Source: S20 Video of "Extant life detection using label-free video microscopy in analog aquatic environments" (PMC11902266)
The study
The authors take a field digital holographic microscope to extreme watery and icy sites and test whether active motion, shape and optical properties can serve as signs of living microbes.

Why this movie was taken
It belongs to the thermal gradient experiment on cryopeg brine, a very salty liquid (12–14% salt) held in permafrost at Utqiaġvik, Alaska, and sampled at –6 °C. In a field laboratory the brine was held in a linear gradient from 7.5 to 32 °C for about one hour; this recording is from the 17.5 °C position. Nothing is stained: grey contrast comes from how particles absorb and scatter 405 nm laser light. It appears to be a hologram reconstruction at one focal plane (not stated). Single panel, scale bar 25 µm. The number at top left runs 0 to 59 and appears to be a frame count; the maximum acquisition rate was 15 frames per second, but the interval here is not stated. A red arrow added by the authors is visible in the last frame. Passive motion can include Brownian motion, fluid flow, and sinking or floating.

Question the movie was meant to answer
How do particles in the brine move at 17.5 °C, and does any move in a way that passive motion does not explain?

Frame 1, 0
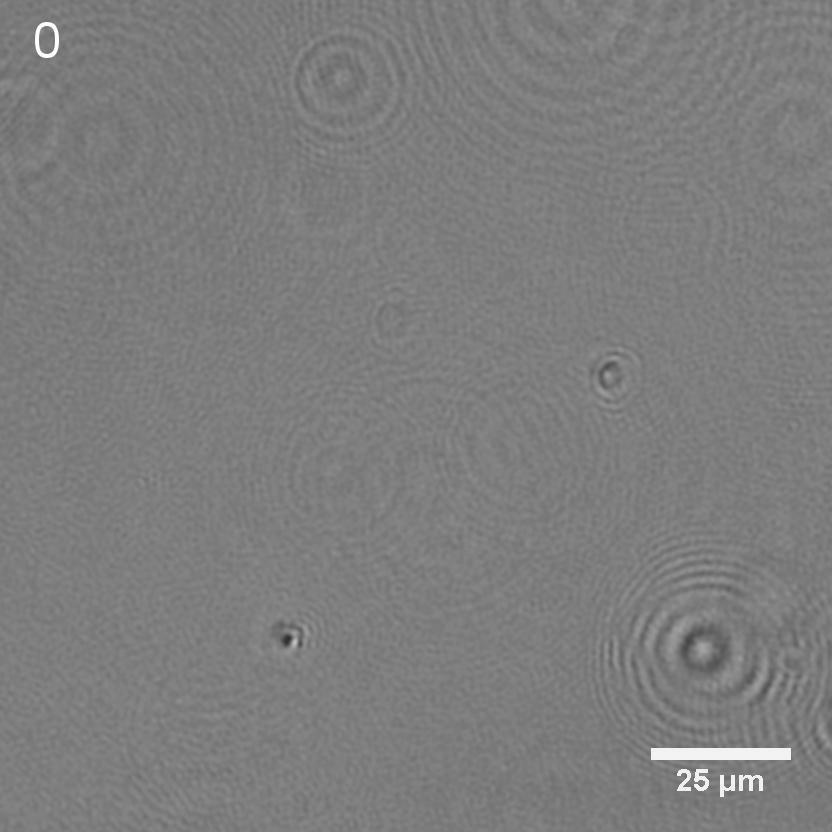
The system is a sparse suspension of microbes and mineral or organic debris in permafrost brine. Other work on cryopeg brines found dense bacterial communities dominated by *Marinobacter*, a genus whose swimming members use a polar flagellum. Such cells must balance 12–14% salt osmotically, probably with compatible solutes, and keep membranes and enzymes working at –6 °C. A flagellar motor draws on an ion gradient across the membrane, so sustained swimming would show that a cell is energised. Here the brine sits about 23 °C above its native temperature. Warming thins the brine and can speed metabolism and motors, but it can also stress cold-adapted cells, and it quickens Brownian motion in living and dead particles alike. The test is whether any particle follows a path that diffusion, shared flow or settling cannot explain.

At the start, one compact particle, roughly 2–3 µm across, lies close to focus, and a second, farther toward the middle of the field, is slightly defocused. Several others lie at different depths and appear only as diffraction rings, whose width reflects defocus rather than body size. The compact particle could be a bacterium, a small cell cluster or a mineral grain; with no label and no motion yet to judge, nothing here can be called alive.

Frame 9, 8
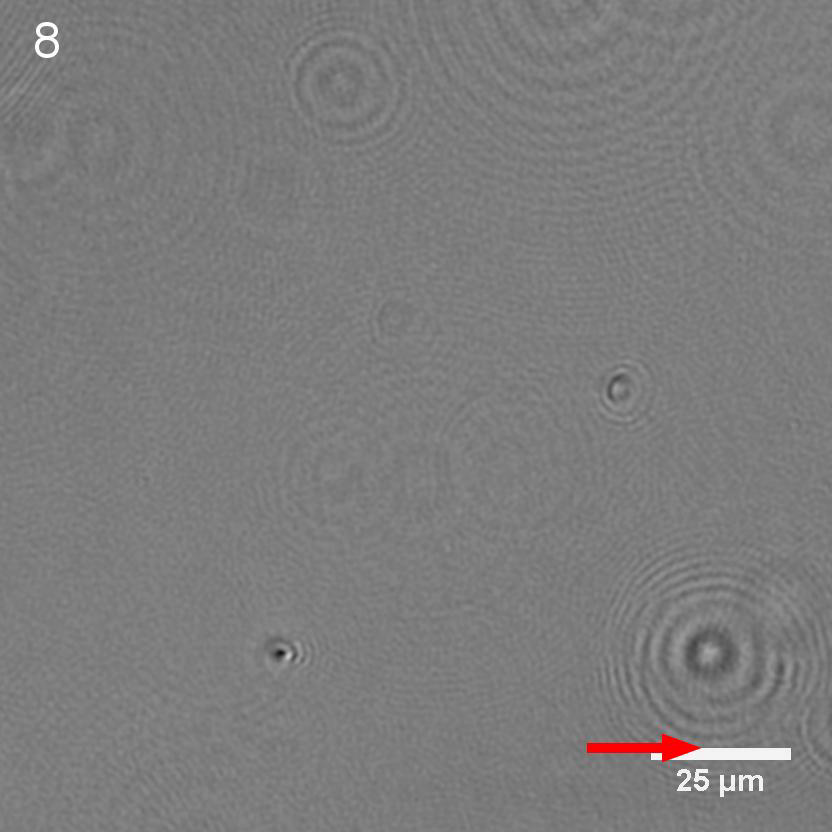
Most visible particles are still behaving like passengers of the brine. The compact particle and the defocused one near mid-field each shift about 3 µm over eight counts. Both move partly in the same direction, but their sideways motion diverges, and the defocused one reverses sideways partway through. The two most distinct ring-forming particles deeper or shallower in the brine shift only about 1 µm, mostly in that same direction. This pattern fits slow flow or settling with Brownian wandering on top, and it would look the same for dead cells or mineral grains.

A candidate swimmer enters at the edge of the field at count 4, marked by the authors' arrow. A small dark scattering body lies just ahead of the tip at counts 4–6 and moves with it, about 7 µm per count, so the motion does not rest on the arrow alone. Arrow and body head against the shared drift, which bulk flow or settling would not produce, so flagellar swimming is the likelier cause. The tip covers about 20 µm by count 7, then barely moves by count 8. That need not be a pause: a dark spot about 5 µm farther along the course at count 8 may be the cell, already crossing the large-ring particle's fringes and ahead of the marker.

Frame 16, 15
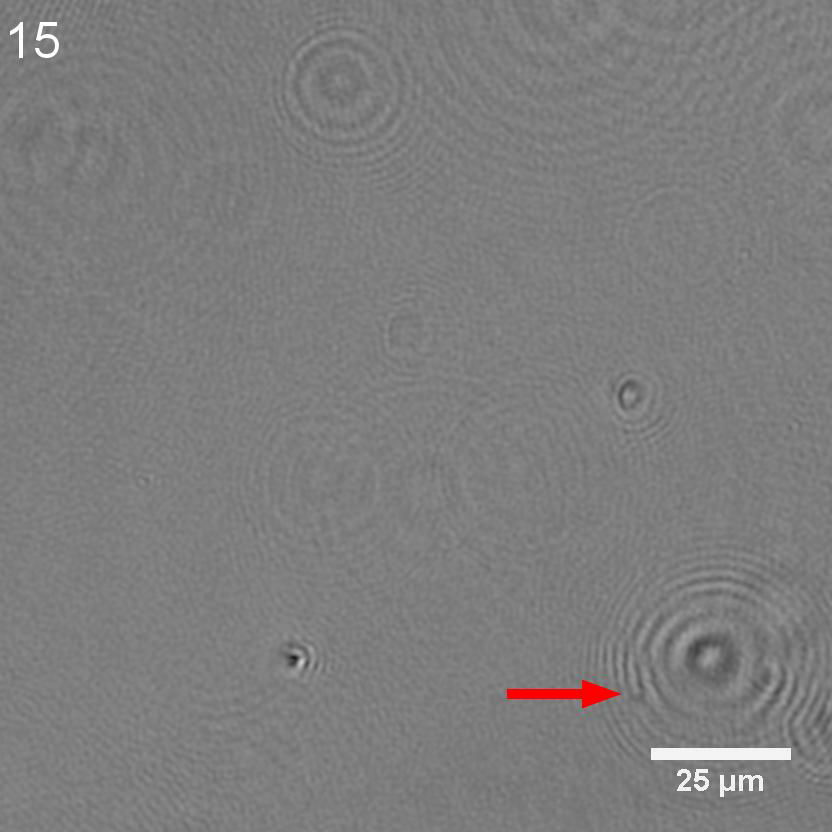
The marked object is probably a small swimming cell, but its path is hard to follow where it crosses the large-ring particle's fringes. At count 9 the arrow jumps about 9 µm onward along its entry course, and a distinct dark body sits just ahead of it. At count 10 the arrow jumps about 14 µm back, then retraces the same course for about 22 µm by count 15. Meanwhile the compact, mid-field and faint ring particles drift only 1–2.5 µm, partly or roughly the opposite way, and the large-ring particle about 1 µm.

Polar flagellates can back up by reversing the motor, so the cell may have reversed and then reversed again. However, a 14 µm step would be about 200 µm/s at the maximum frame rate, and no body is separable from the fringes and scale bar at counts 10–13, so arrow misplacement, or a switch to another cell, is as likely.

A dark body is clear again at count 15, ahead of the tip and only about 7 µm from its count-9 position. Since it otherwise covers several micrometres per count, the cell probably stalled, doubled back or moved in depth in between.

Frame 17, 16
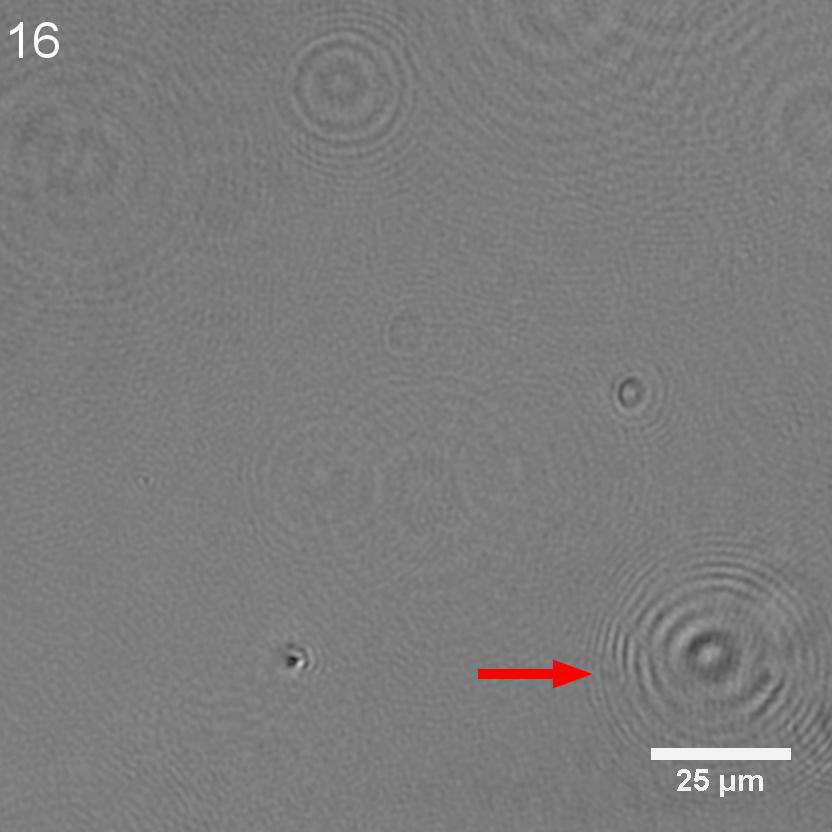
The swimming cell holds its course. The authors' tip steps about 6 µm in one count, the same length and almost the same heading as the step before, and farther from the large-ring particle. Meanwhile the compact, mid-field and large-ring particles each move roughly 0.5 µm or less, so no shared jolt of flow explains the step. A flagellar motor still turning in one sense would.

The body supports this. The dark spot seen against the large particle's rings at count 15 has moved about 6 µm in the same direction and again lies just ahead of the arrow, where it interrupts the outer rings. Its shape remains unresolved, because the ring fringes overlap it.

At 15 frames per second the step would be about 90 µm/s, fast but possible for some marine bacteria, and proportionately less if frames were spaced further apart.

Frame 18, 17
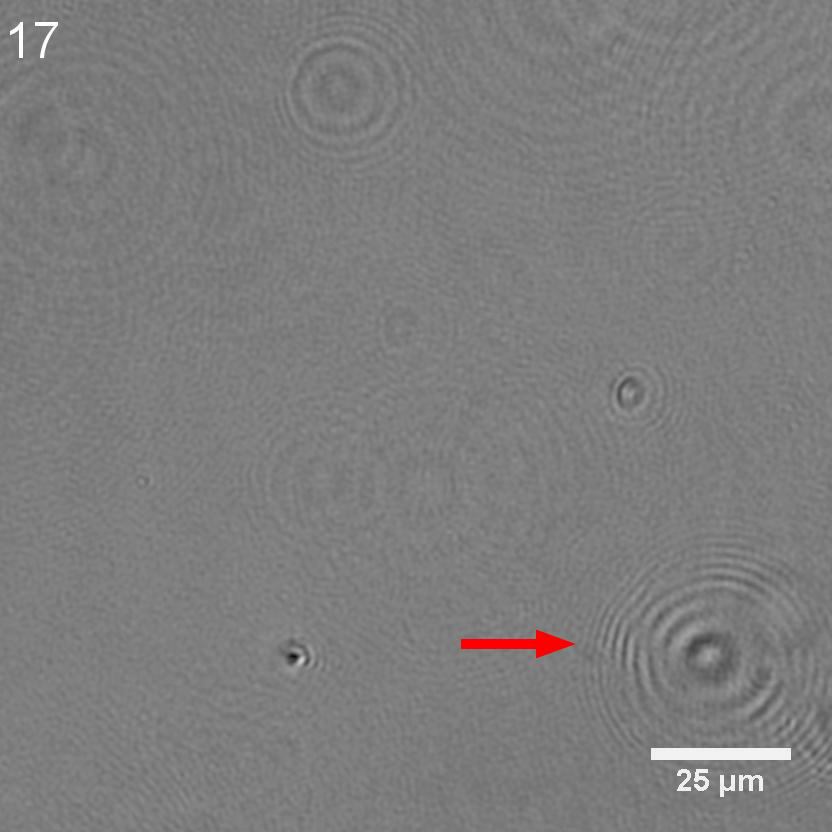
The swimming cell bends its course slightly while keeping its pace. The authors' arrow advances about 6 µm again, but its heading swings by roughly 20–25° and carries the cell still farther from the large-ring particle. Meanwhile the compact, mid-field and large-ring particles each shift by only about 0.5 µm, so shared flow does not explain the path. Similar step lengths before and after the bend suggest steady thrust, though motion in depth is not measured here.

The bend is too shallow for a reversal and milder than a typical flick. Rotational diffusion or a slightly off-axis thrust could produce it, as could imprecise marking over one count.

The body remains just ahead of the tip as a small dark spot interrupting the large particle's outermost rings, and has moved about 5 µm since the last count. That makes a stray arrow placement unlikely, though cell shape and flagellum stay unresolved.

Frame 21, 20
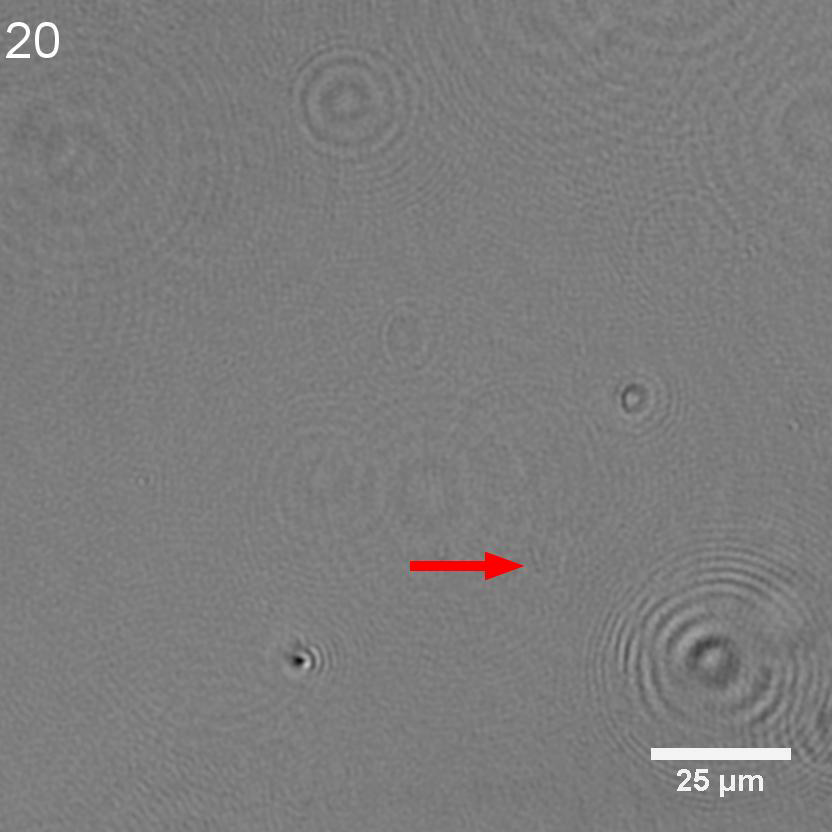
The marked object is now best read as a swimming cell holding a nearly straight run. Its tracking arrow covers about 16 µm in three counts, continuing away from the large-ring particle, while that particle, the compact one and the mid-field one each drift only about 1 µm, roughly the opposite way. Diffusion of a micrometre-sized body would rarely carry it so far on one heading, so a propelling flagellum fits better, with the motor probably still energised at 17.5 °C. At 15 frames per second the run would average about 80 µm/s, and proportionately less if frames were spaced further apart. The bend at count 17 has become a sustained heading, so it was probably a real change of course.

The body clears the large particle's strong rings and is still seen just ahead of the arrow at counts 18 and 19, moving with it. By count 20 it is barely above background, probably because it is leaving focus. It remains too weak to show cell shape. The last step is shorter, about 4.5 µm after two near 6 µm, which could mean slowing, tilting in depth or imprecise marking.

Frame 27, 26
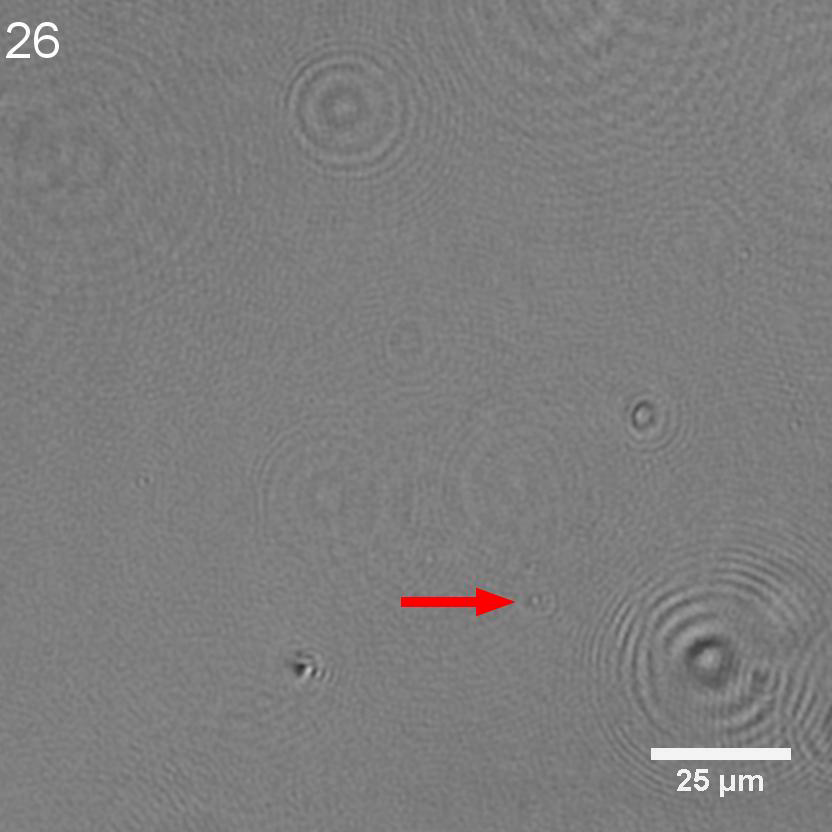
The marked object now behaves like a swimming cell that turns back. Its tracking arrow continues roughly outward for two counts, about 4 then 6 µm, turns back after count 22, and covers about 15 µm by count 26, past its count-20 position. Meanwhile the large-ring particle stays almost still, the compact one moves about 1 µm and the mid-field one about 4 µm, with no matching reversal. The return leg runs roughly with that drift, but is too long for drift alone.

In other polar flagellates, switching the motor's rotation swaps pushing for pulling and sends the cell back almost along its track. That is probably what happened here, though the flagellum cannot be seen. The return nearly reverses only the last outward step; it lies about 40° off the earlier run, so the cell had either bent its course just before the switch or turned by less than a full reversal.

No body can be separated at counts 21–23, so the moment of turning rests on the arrow. A scattering mark reappears ahead of it at counts 24–25, and by count 26 it is a small, paired spot about 2–3 µm across, so the body is probably nearing focus. Steps shorten to about 3–4 µm, from slowing or movement in depth.

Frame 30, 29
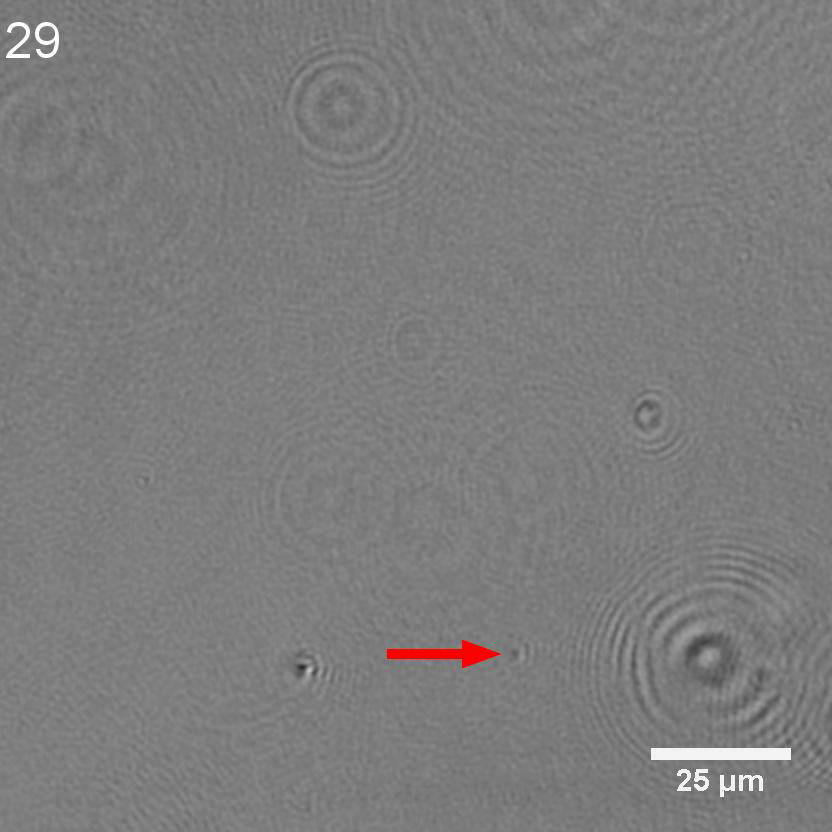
The swimming cell keeps running after its turn-back, and its body can now be followed directly. A small scattering spot just ahead of the authors' arrow advances about 10 µm in three counts, in fairly even steps of roughly 3–4 µm. The shorter steps noted at count 26 were therefore not the start of a stop. The compact and large-ring particles barely move, and the mid-field one shifts only about 1 µm, on a different heading, so drift now explains the return leg poorly. A flagellum under steady drive remains the best explanation.

The cell covers less ground per count than the roughly 6 µm of much of its outward run. In *Pseudomonas putida*, cells swim about half as fast when the flagella wrap around the body as when they push or pull (PMC5711944); something similar is possible here, but swimming at a tilt in depth would also shorten the projected steps.

The spot grows steadily darker and more compact, its contrast roughly doubling from count 26 to count 29, probably as the cell comes into focus, though body rotation could also change its scattering. Its shape remains unresolved.

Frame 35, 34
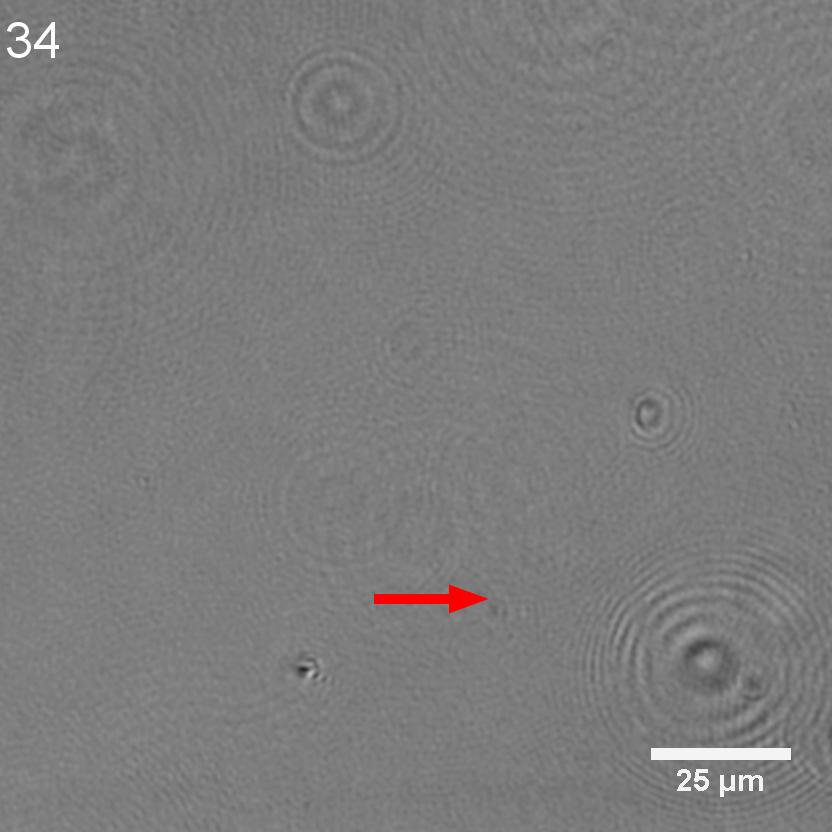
The swimming cell turns back a second time, which strengthens the case for run-and-reverse swimming. Its faint body advances about 2 µm and then 1 µm to count 31, then retreats almost exactly opposite to that heading, covering roughly 12 µm by count 34. The compact, mid-field and large-ring particles each shift less than about 0.5 µm, so no reversal of shared flow explains this, and diffusion would rarely give such a straight path back.

A polar motor switching rotation direction probably drives the turn. Switching typically takes milliseconds in other bacteria, so the short steps at counts 30–31 may combine forward and backward travel within a count, or movement in depth. Steps then lengthen to about 3.5–5 µm, so the cell has not run out of drive. Repeated reversals could help it sample its surroundings or back out of narrow brine channels, but no stimulus is visible here.

The body blurs again by counts 33–34, perhaps as it leaves focus; its shape and flagellum remain unresolved.

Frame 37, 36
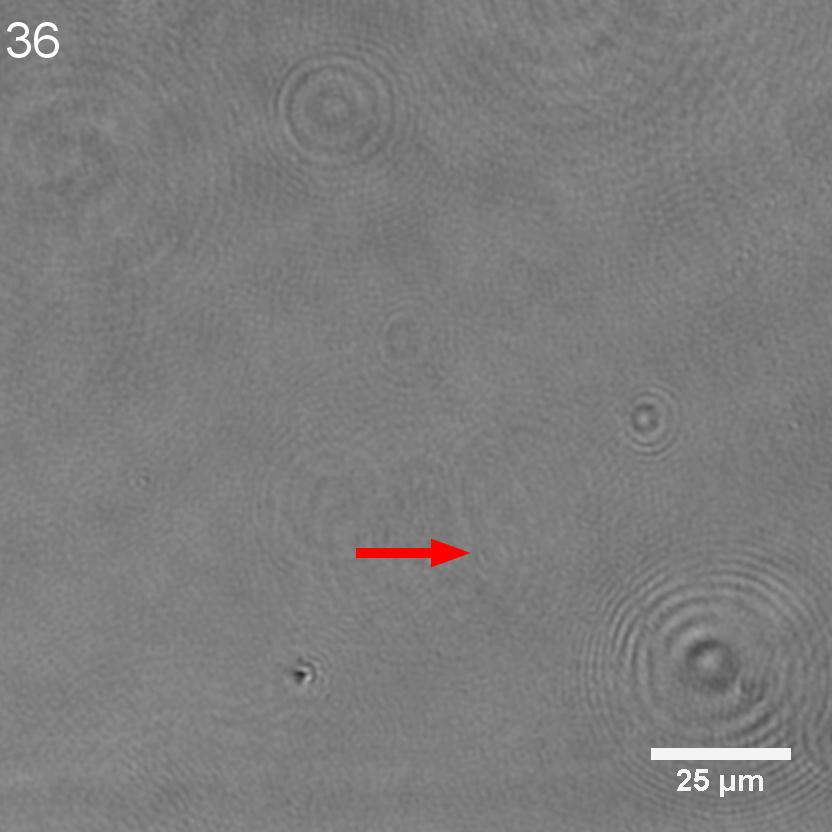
The swimming cell continues its run after the second reversal, with its motor probably still under steady drive. The authors' arrow advances about 9 µm in two nearly equal steps of 4.5–5 µm, slightly longer than most of the steps just after the turn. The compact and mid-field particles drift only about 1 µm, roughly the opposite way, and the large-ring particle hardly moves, so the cell is travelling against the local drift rather than with it. At 15 frames per second this would be about 70 µm/s, near the average of its earlier straight run.

The path bends sideways in the second step. Rotational diffusion or a slight off-axis thrust could turn a small cell this much, but so could imprecise marking.

The body has faded to faint fringes ahead of the tip and is barely separable from background at count 36. It has probably swum out of the focal plane, so the projected steps may understate its true speed, and the evidence again rests mainly on the authors' tracking.

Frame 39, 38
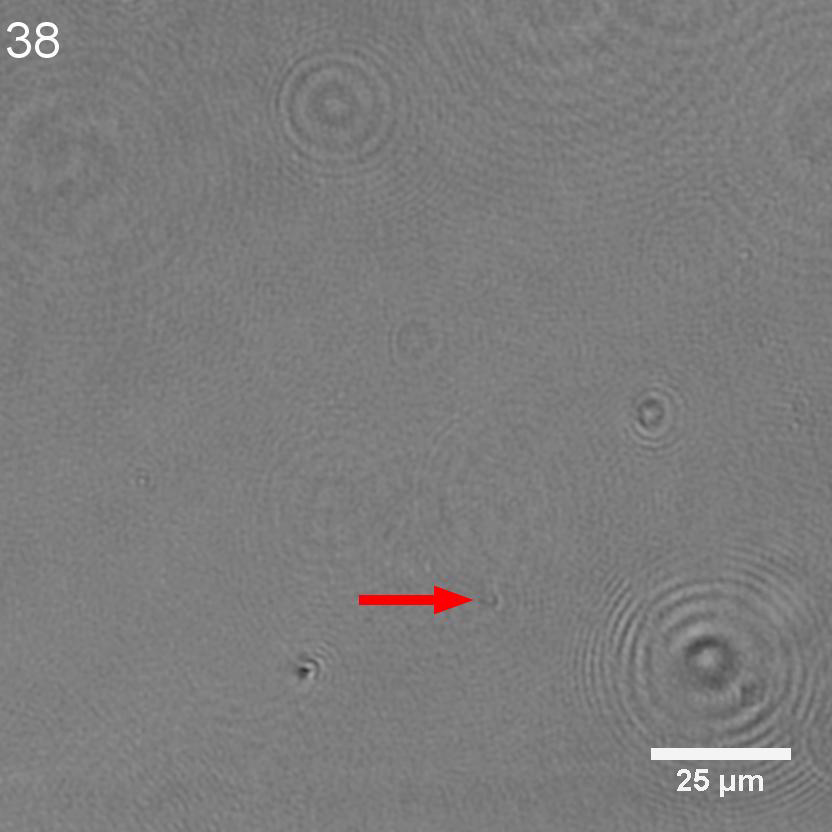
The swimming cell turns back a third time, ending a run of about 22 µm against the local drift. Just after count 36 the authors' arrow reverses, retreating about 5 µm and then 3.5 µm on a heading roughly opposite to most of the last run. The compact and mid-field particles move only about 1 µm, and on a quite different heading, while the large-ring particle hardly moves. Neighbouring fluid therefore did not carry the cell back, and a polar motor switching its rotation sense is the likely cause.

The turn itself rests on the arrow, because the body is lost in the background at count 36. The reversal does not: a small scattering body reappears just ahead of the tip at count 37, farther out than its last clear position at count 34, and by count 38 it has moved about 4 µm back as a small paired spot. The cell has probably come back toward focus after fading, so its path likely includes movement in depth.

Two runs of roughly 9 and 5 counts between successive turn-backs fit a motor that switches at irregular times; no stimulus is visible here.

